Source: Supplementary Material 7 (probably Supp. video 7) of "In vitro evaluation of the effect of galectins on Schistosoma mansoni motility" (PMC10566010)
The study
The authors put adult male-female pairs of the parasitic trematode Schistosoma mansoni (Puerto Rican strain, recovered from infected mice) in culture wells, treat them with recombinant mouse galectin-1, -2 or -3 (sugar-binding proteins, 10 µM), or with the drug praziquantel (10 or 100 µM, positive control), and score their motility from 0 (none) to 4 (normal). PBS and DMSO are the solvent controls.

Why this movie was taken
It is one of seven videos, apparently one per condition, recorded after 24 h of treatment at 37 °C, 5% CO2, in serum-free RPMI-1640 medium. The caption does not name the treatment; from file order it is probably galectin-3, possibly galectin-2. Single panel, stereomicroscope view in transmitted light with no fluorescent marker: worms look dark on a pale pinkish background. No label, clock or scale bar is visible in the first and last frames; frame interval and scale are not stated.

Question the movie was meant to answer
What are the posture and movement of the worms after 24 h in this condition?

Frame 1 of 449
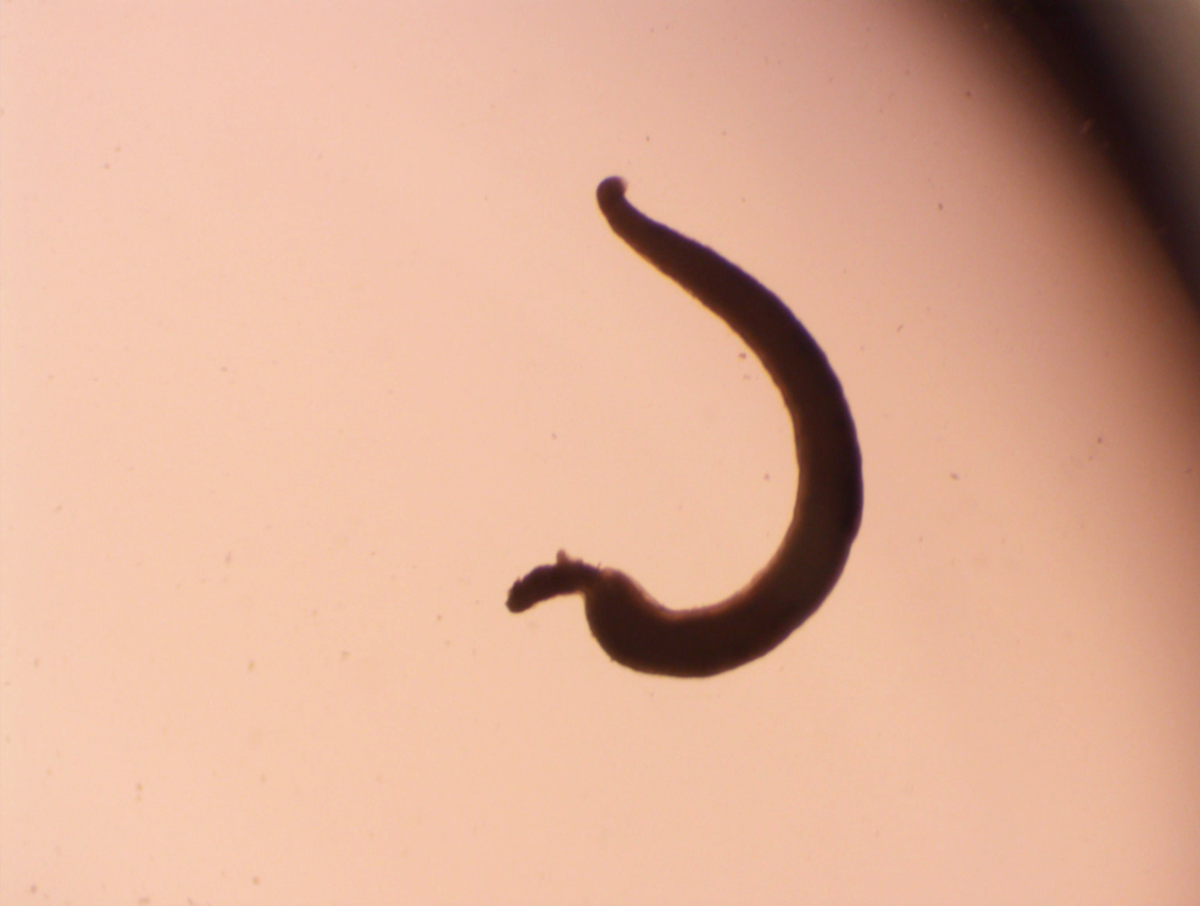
The subject appears to be an adult male *Schistosoma mansoni*, a blood fluke that normally lives in the mesenteric veins with a slender female held in his gynaecophoral canal, the groove formed by his infolded body edges. His thick body tapers to a small hooked tip, probably the tail. At the other end a narrow, ragged-edged forebody carries a small projection on the inside of the curve, probably the stalked ventral sucker, with the oral sucker expected at the free tip. No female is visible outside him; one could be hidden in the canal, since the dense body blocks the transmitted light.

In schistosomes generally, circular, longitudinal and oblique muscle under a syncytial tegument bends and lengthens the body and works the suckers, under nervous control. The experiment asks whether a host galectin, by binding sugars on the worm's surface, disturbs that movement; praziquantel, which triggers calcium entry and spastic paralysis, is the contrast.

After 24 h the worm holds an open C, neither tightly coiled nor shortened into the compact form typical of strong praziquantel contracture. That argues against whole-body contracture, but one still frame cannot distinguish active bending from flaccid rest, and the ragged forebody could be contracted, folded or damaged.

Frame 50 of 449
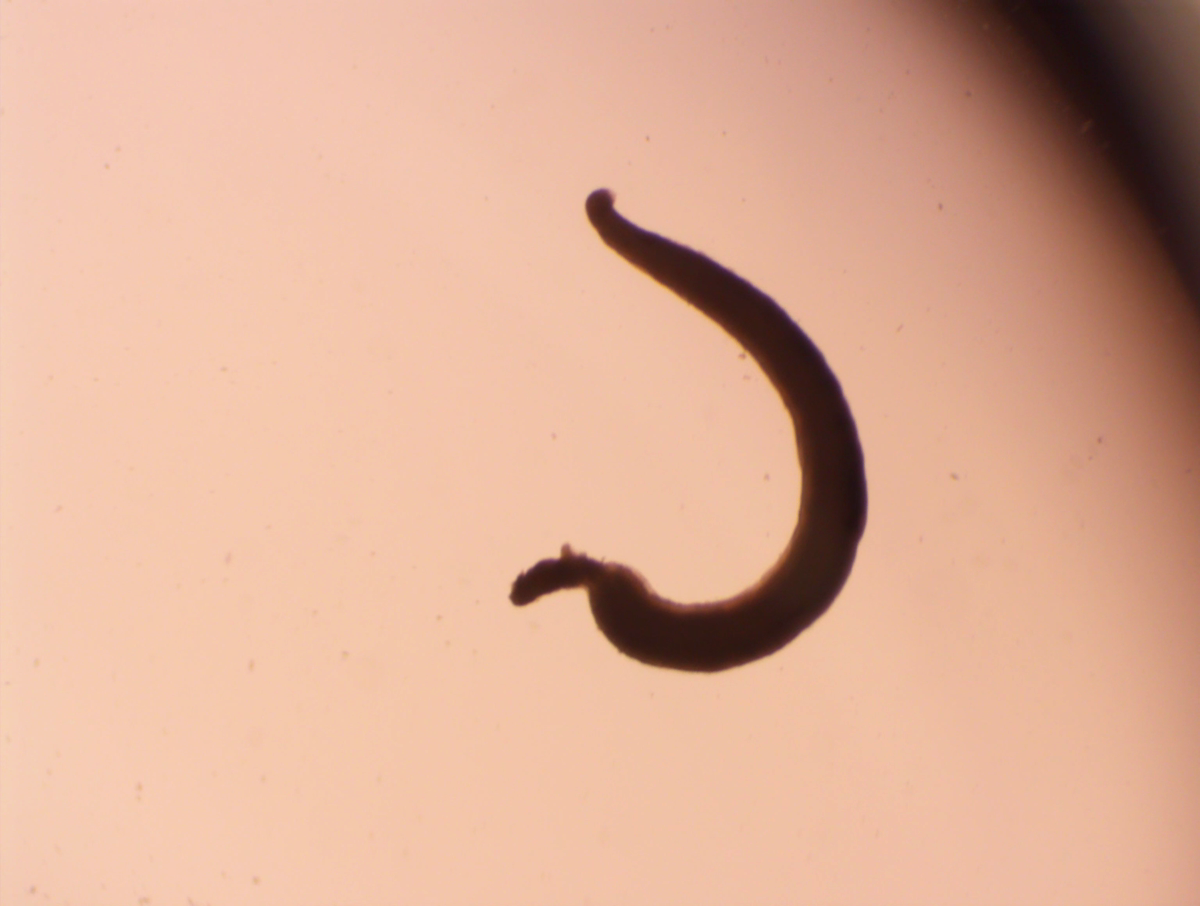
The worm is still moving, gently: it slowly tightens its open C without travelling. After a small early opening, when the forebody dips away from the arc and then swings back, the tail tip moves inward while the forebody shifts less, so the gap between the two ends finishes about 6% narrower. The specks around the worm stay put, which rules out stage movement, and parts of the body bend in opposite senses, which rigid drift would not produce, though slight rolling or tilting could contribute.

The tightening sits just ahead of mid-body, where the trunk bends about 7° further, while the front trunk behind the forebody straightens by about 6°. Inner-side longitudinal muscle is therefore probably shortening in the middle of the body as it lets go in front, a backward shift of the bend that argues for muscle activity and against flaccid rest. The hind trunk keeps its curve, so the tail is mostly carried.

Body thickness barely changes, and no peristaltic wave or vigorous coiling appears. The forebody stays narrow and ragged, and the probable ventral sucker shows no clear extension or grip. The worm is clearly alive, but without the frame interval or a control its activity cannot be attributed to a galectin.

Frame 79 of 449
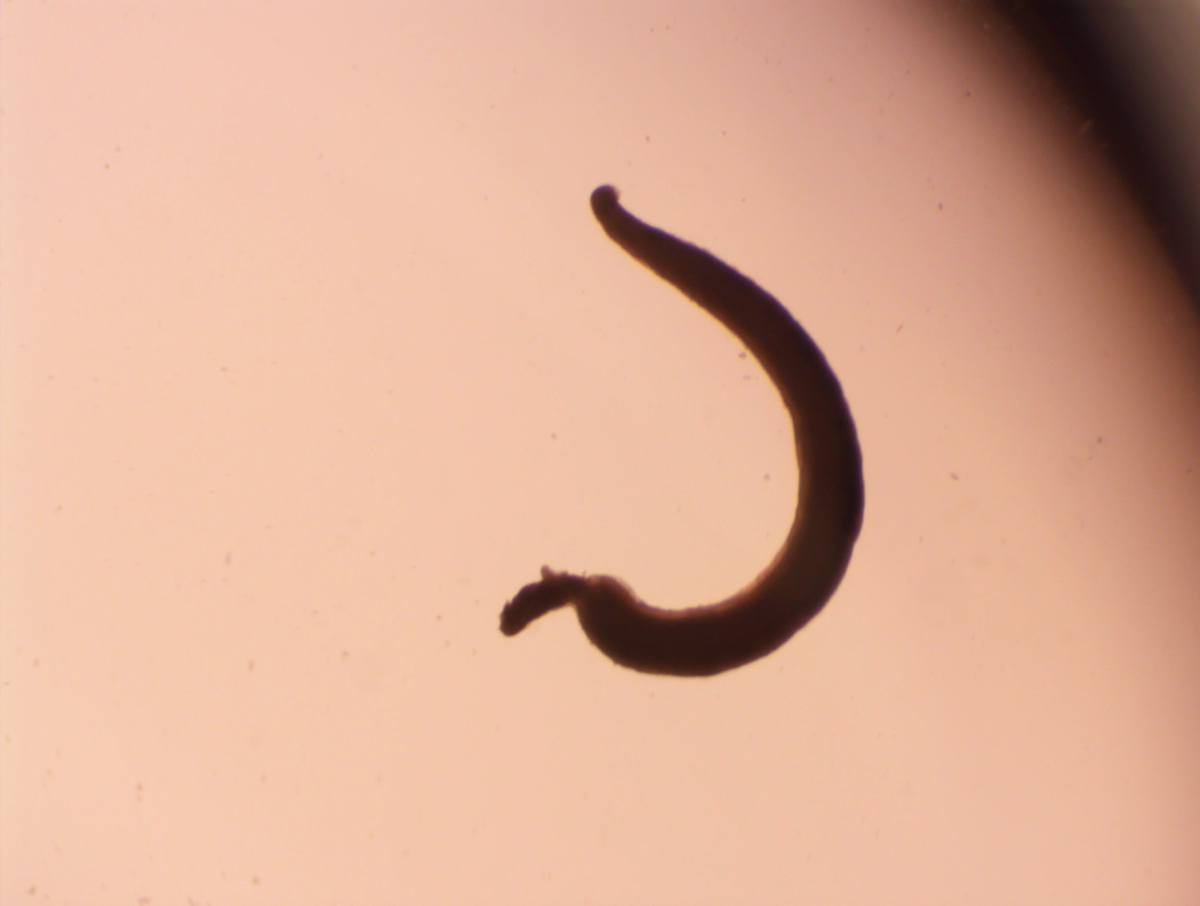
The worm now reverses its bend: the C tightens slightly more at first, then opens as tail and forebody swing apart. The gap between the ends finishes about 10% wider than at frame 50, while the surrounding specks stay put. Most of the opening comes in the second half of the interval. The forebody makes the largest movement, and its tip turns toward the outside of the arc; the tail and front trunk shift less.

This close-then-open cycle strengthens the case for living neuromuscular control over a flaccid body drifting. Longitudinal muscle along the inner side is probably relaxing, perhaps with outer-side muscle pulling or the body recoiling elastically; the outline cannot separate these. The reversal also weighs further against fixed, spastic contracture.

The forebody and its probable ventral sucker move together freely, with no sign of attachment. The trunk keeps its thickness, and no travelling wave or net locomotion appears, so activity remains low.

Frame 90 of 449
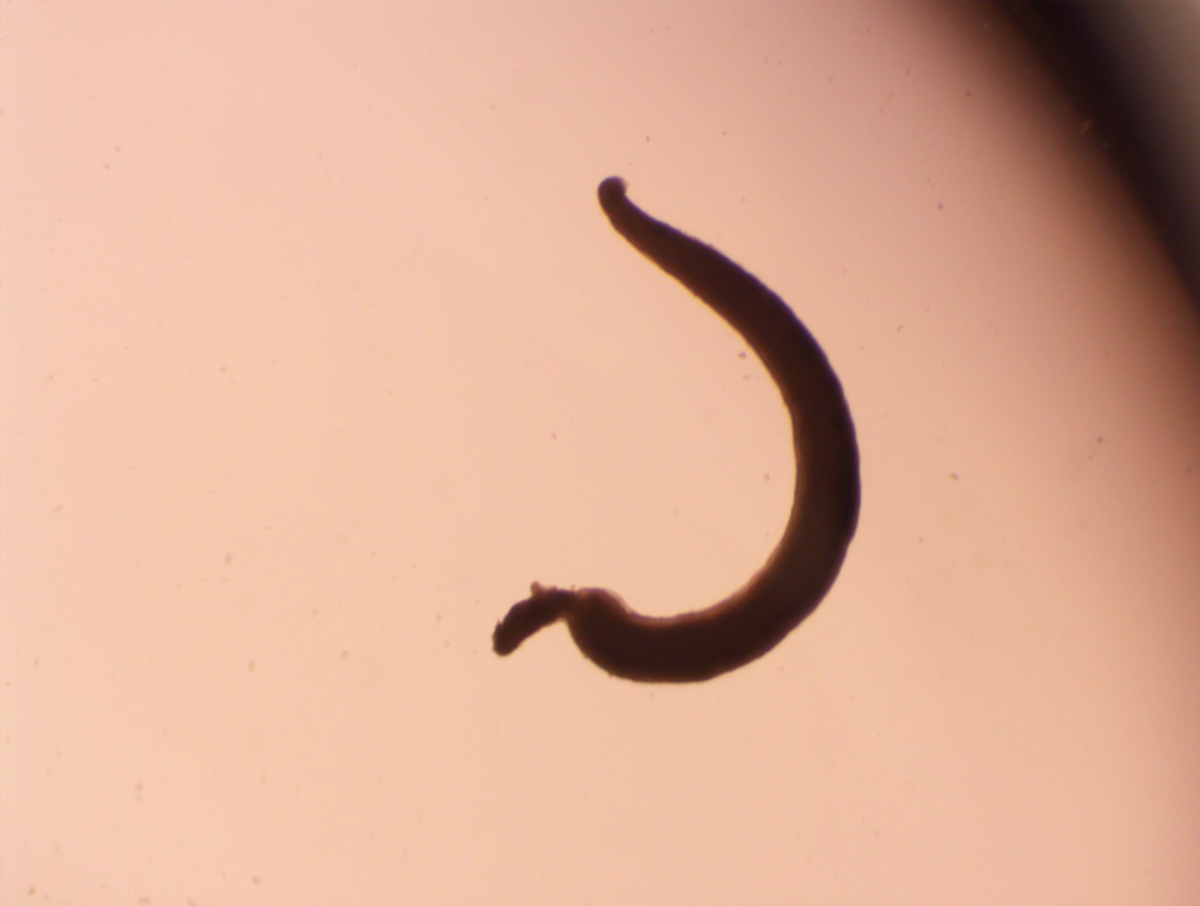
The worm keeps uncurling, extending the relaxation phase begun before frame 79. Tail and forebody continue to separate smoothly, widening the gap between them by about another 7%, with no pause or twitch. The middle of the trunk shifts slightly toward the inside of the arc as both ends move outward, while nearby specks stay still. This flattening is a real change in bend, since drift would carry all parts the same way, although slight tilting could still contribute.

The opening is concentrated between about a quarter and a half of the way back from the head. The hind trunk keeps its curve and is carried outward by this hinge, and the forebody is carried by the front trunk with almost no bending of its own. Inner-side longitudinal muscle is probably still letting go in the front half, with elastic recoil or outer-side contraction straightening the body. The slow, even pace fits low muscle tone as well as gentle active extension, so this interval alone does not show vigorous motor drive.

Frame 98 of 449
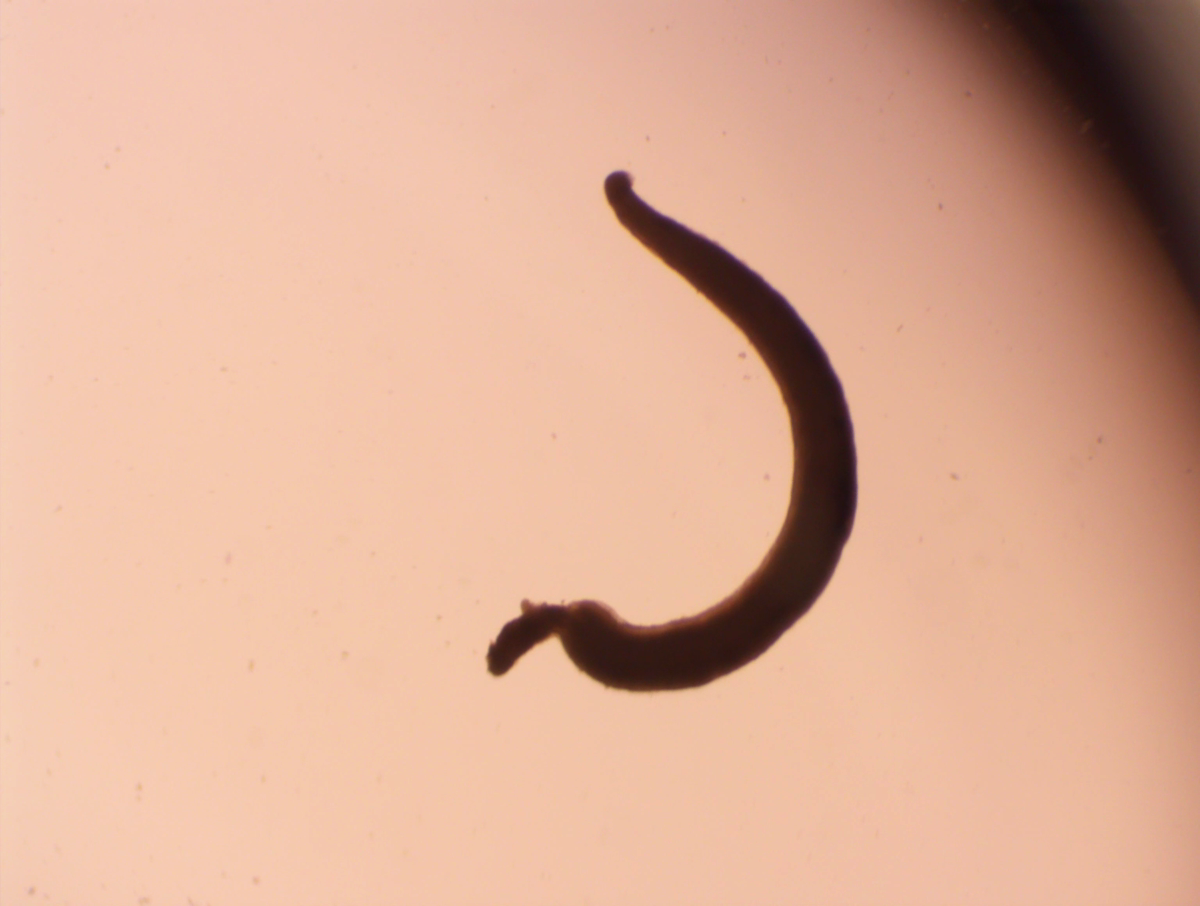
The worm is still uncurling, and the stroke shows no sign of running out. The gap between tail and forebody widens by about another 6% in somewhat fewer frames than the last similar step. Simple elastic recoil would be expected to slow as the body neared its resting shape, so this steady pace slightly favours continuing muscle control, either outer-side longitudinal muscle pulling or inner-side muscle gradually releasing. Small changes in tilt keep that tentative.

The front half does the work: the bend opens between about a quarter and 45% of the way back, the front trunk swings outward carrying the forebody a little over twice as far as the tail tip moves, and the mid-trunk edges slightly inward. The unchanged hind trunk turns outward as one piece. The forebody keeps its angle to the front trunk and its narrow, ragged form, and the probable ventral sucker neither extends nor grips. The trunk shows no obvious thinning or travelling constriction, so circular muscle is probably adding little, and the movement remains slow bending in place rather than crawling.

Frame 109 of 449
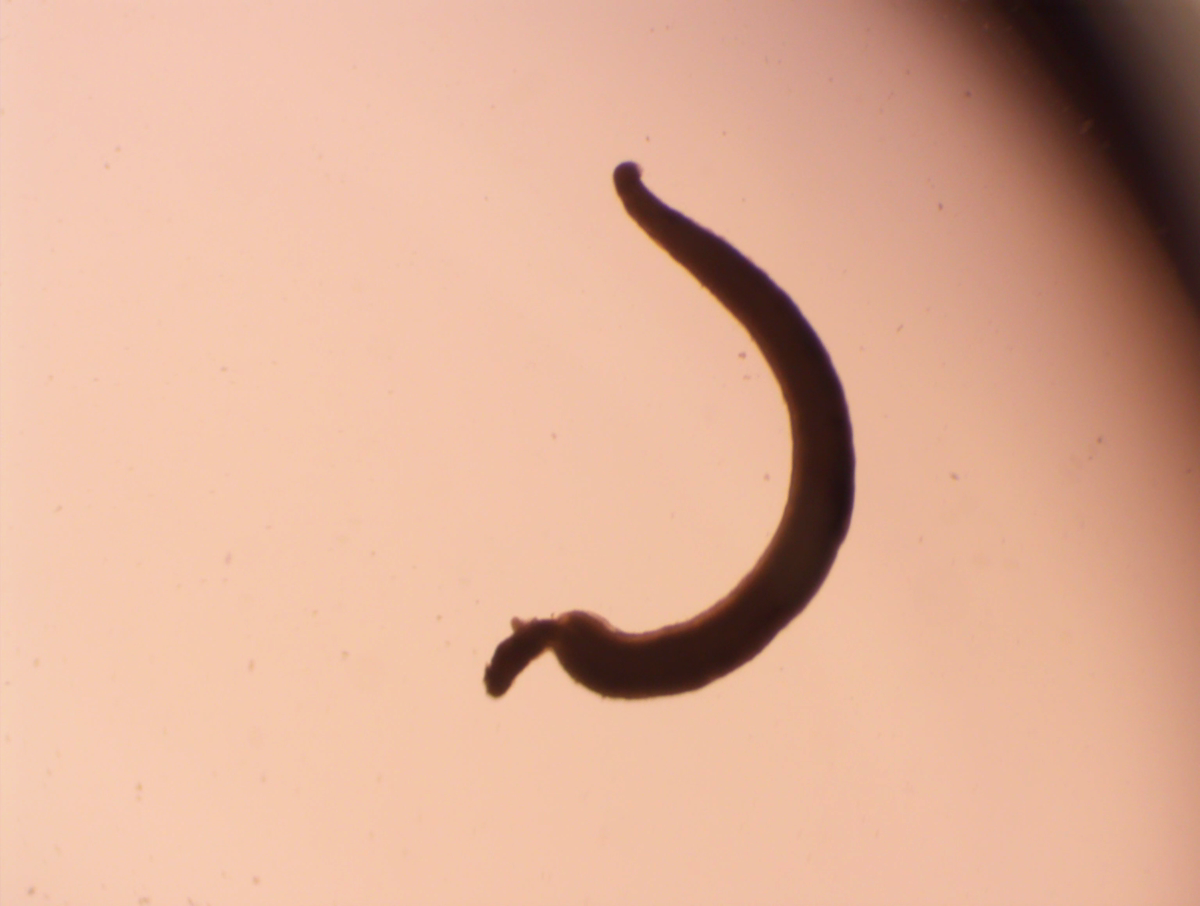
The worm is still uncurling, but the stroke is now losing speed at the front. The gap between tail and forebody widens by another 6–7%, while nearby specks stay put. The front end opens fastest in the first third or so of the interval and then creeps, whereas the tail keeps drifting outward slowly.

This slowing weakens my last note's argument that a steady pace favoured active control: inner-side longitudinal muscle letting go, with passive recoil toward a resting shape, now explains the movement about as well. Fading contraction of outer-side muscle would look similar.

The forebody tip travels about one and a half times as far as the tail tip, but the tail is still carried: the hind trunk keeps its curve and the bend opens only in the front half. The forebody also turns about three degrees further outward on the front trunk, while its narrow form and probable ventral sucker are unchanged. Trunk thickness holds, so the worm remains capable of gentle bending, without locomotion.

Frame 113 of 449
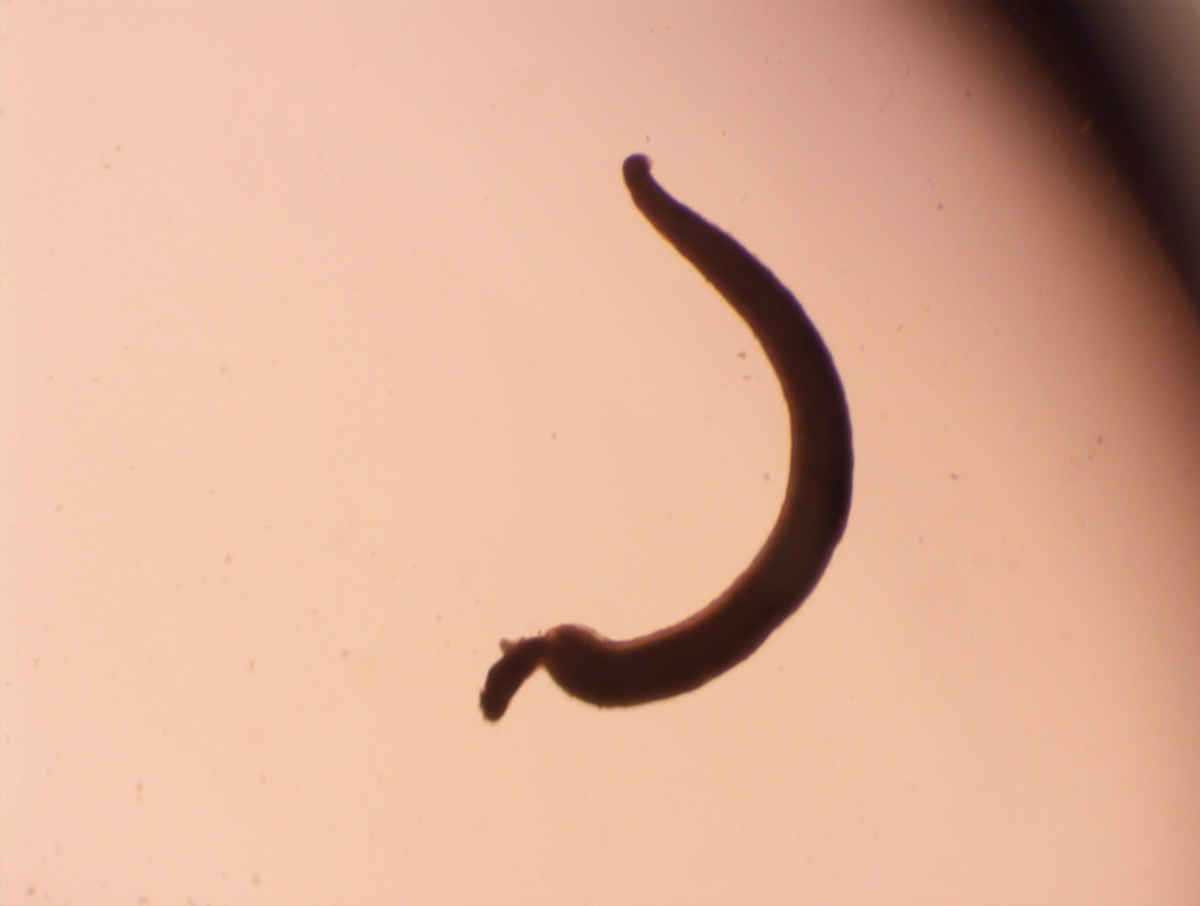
The worm is still uncurling, and the stroke has picked up speed again. The gap between tail and forebody widens by about 6%, as much as in the previous step but in roughly a third of the frames. The forebody starts slowly and makes most of its swing in the second half, while the tail moves outward more evenly.

The slowdown I described at frame 109 was therefore a lull, not the end of the stroke. Simple recoil should keep fading, so this speeding up again favours renewed muscle control, probably outer-side longitudinal muscle pulling or another stepwise release of inner-side tone; uneven frame timing could exaggerate it.

The forebody tip again moves farther than the tail, about twice as far. The front trunk carries nearly all of that swing, with the forebody keeping its angle on it, while the mid-trunk edges slightly inward. Trunk thickness is unchanged and the probable ventral sucker does not grip, so the worm is bending in place, not crawling.

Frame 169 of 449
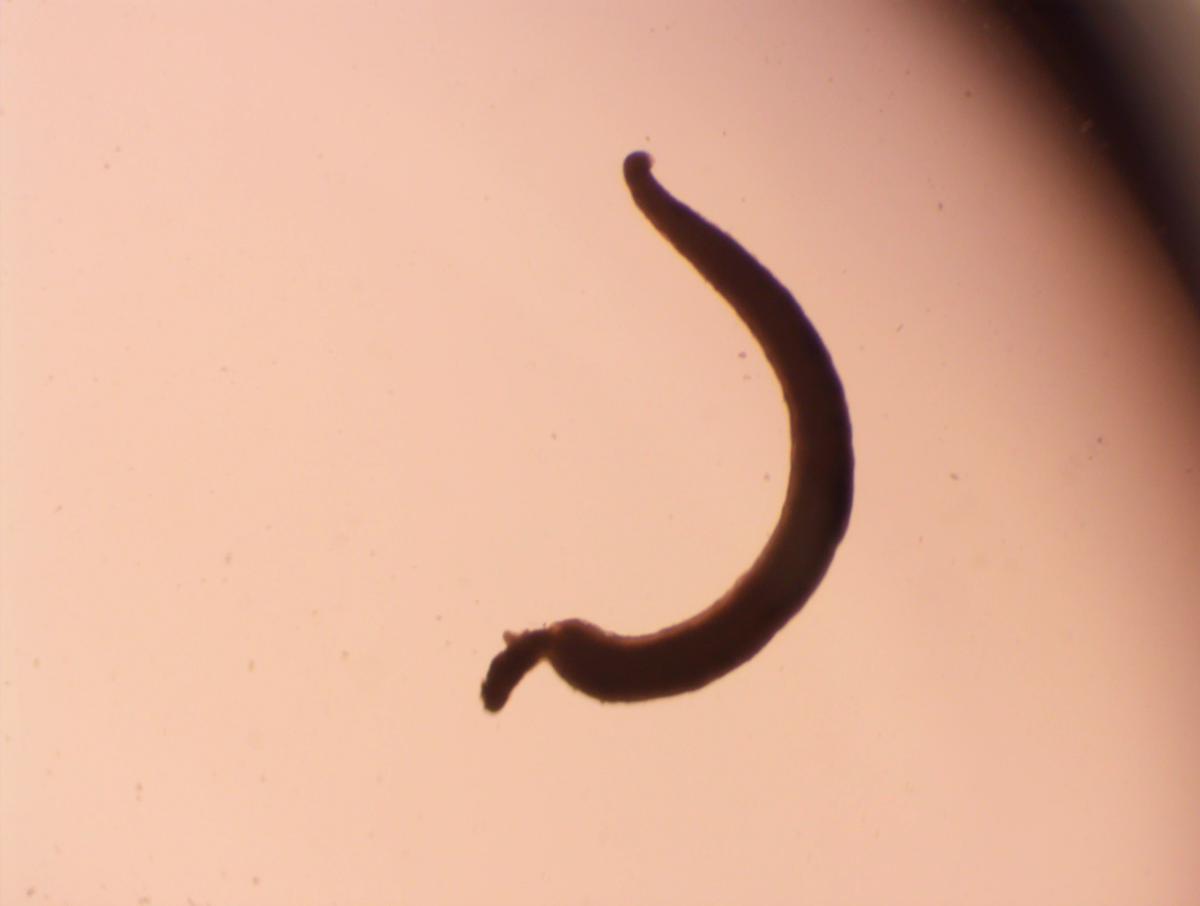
The worm finishes its uncurling almost imperceptibly, reaches its widest C so far, and then begins to curl again. The forebody first nods about six degrees toward the inside of the arc while the trunk behind it barely shifts, and returns within about fifteen frames. It then keeps turning slowly outward, so the gap between the ends creeps about 3% beyond its frame 113 value at around frame 158. In the last ten or so frames the forebody and front trunk swing inward, closing the gap by about 4% and leaving it about 1% narrower than at frame 113.

Nearby specks stay still, so these are changes in bend, although slight tilting could contribute. The nod is probably a brief shortening of inner-side longitudinal muscle local to the forebody, and the slow extra opening came mostly from the forebody bending outward on a nearly still trunk.

The trunk's pause fits either balanced muscle tone or passive rest at the end of the stroke. The separate forebody movements show that neuromuscular activity probably persists there, making complete paralysis unlikely. The worm neither coils, grips nor crawls.

